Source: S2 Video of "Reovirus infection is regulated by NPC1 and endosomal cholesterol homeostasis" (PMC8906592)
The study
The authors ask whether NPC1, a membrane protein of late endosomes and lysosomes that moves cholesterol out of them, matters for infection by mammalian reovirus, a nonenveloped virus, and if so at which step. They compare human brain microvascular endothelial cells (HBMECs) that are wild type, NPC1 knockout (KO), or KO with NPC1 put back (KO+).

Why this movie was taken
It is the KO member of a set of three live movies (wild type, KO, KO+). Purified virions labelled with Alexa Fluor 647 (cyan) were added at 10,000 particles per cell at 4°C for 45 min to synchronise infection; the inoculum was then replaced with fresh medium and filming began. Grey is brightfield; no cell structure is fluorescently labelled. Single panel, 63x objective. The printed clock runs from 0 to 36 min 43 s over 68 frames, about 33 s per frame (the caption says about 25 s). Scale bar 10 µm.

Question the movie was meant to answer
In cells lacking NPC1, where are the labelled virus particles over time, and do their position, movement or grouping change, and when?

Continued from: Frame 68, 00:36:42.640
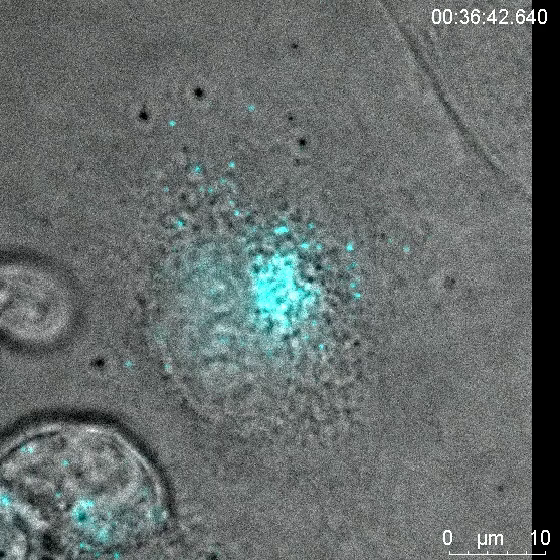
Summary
Reovirus binds the cell surface. From other work, it is then endocytosed and delivered to late endosomes, where cathepsins strip its outer capsid (PMC8942271). In this NPC1-lacking cell, virions begin as scattered puncta, mostly over the thin cytoplasm (0 min). By 3.5 min, puncta at the front tip creep inward at about 0.8 µm per minute, probably with cortical actin flow, while the shoulder beside the ruffling edge gathers and moves faster and the far flank hardly moves. From 4.5 to 14 min, virions collect into groups in the organelle-rich zone that repeatedly loosen and re-form, while some clumps pause and then move several µm. A broad accumulation reaches the nuclear margin around 15 min and becomes a dense band by 18 min. It spreads, splits and regroups until about 24 min, as a dark edge sharpens around the thick cell body, then forms a compact focus near 27 min. It opens again, but remains beside the nucleus to the end, finishing about 7 by 8 µm. The periphery is largely emptied. Separate carriers gathered by dynein near the microtubule-organising centre would explain a fixed position with changing shape, though neither is labelled.

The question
Without NPC1, virions are peripheral at 0 min, partly grouped in the organelle-rich zone at 10.5 min, beside the nucleus from about 15 min (a clear band at 18 min), and concentrated there at 27 and 37 min. Their spread about their own centre falls from about 12 µm at 0 min to 11 at 10.5 min, 7 at 18 min and 4 at 27 min and after. Movement changes from an uneven slow creep to intermittent runs, then to local regrouping around a stable position; frames are about 1 min apart after 20 min, so fast late runs would be missed. The movie answers the positional question clearly for this one cell, apart from focus shifts and uncertain particle matching. In the companion movies, the KO+ cell shows large virion clouds by about 16 to 18 min and one mass by the end, and the wild-type cell still carries most virions around its rim at 27 min. So this knockout cell shows no delay in gathering, though each genotype is represented by one cell and the cells differ in shape and contraction. NPC1 is not required for this gathering. Internalisation, compartment identity and uncoating are not shown.

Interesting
1. Virion groups repeatedly come apart and re-form (9, 14, 20 and 31 min). They may be separate endosomes clustering without fusing. I am fairly sure grouping is reversible, less sure of the cause, because focus changes contribute. Volumetric imaging with Rab5, Rab7 and LAMP1 markers, plus nocodazole or dynein inhibition, would test this.

2. Early movement differs by region: slow at the front tip, faster at the shoulder beside the ruffle, nearly absent on the far flank, where virions later sit on a membrane fold that appears at about 14 min. Local membrane remodelling may decide which virions start inward first. My confidence is moderate; debris proved an erratic tracer of surface movement. Labelled actin and membrane, inhibition of actin or myosin II, and an acid-strip or antibody-quench assay for surface virions would separate these stages.

3. The virions become compact as a dark edge forms around the nucleus and granules (about 22 to 27 min). Rounding of the cell body could crowd them further, beyond directed transport, and the wild-type cell also contracts. Confidence is low, because a focus change could sharpen this edge. Three-dimensional imaging with a membrane marker, measuring virion position relative to lysosomes in all three genotypes, would separate crowding from transport.

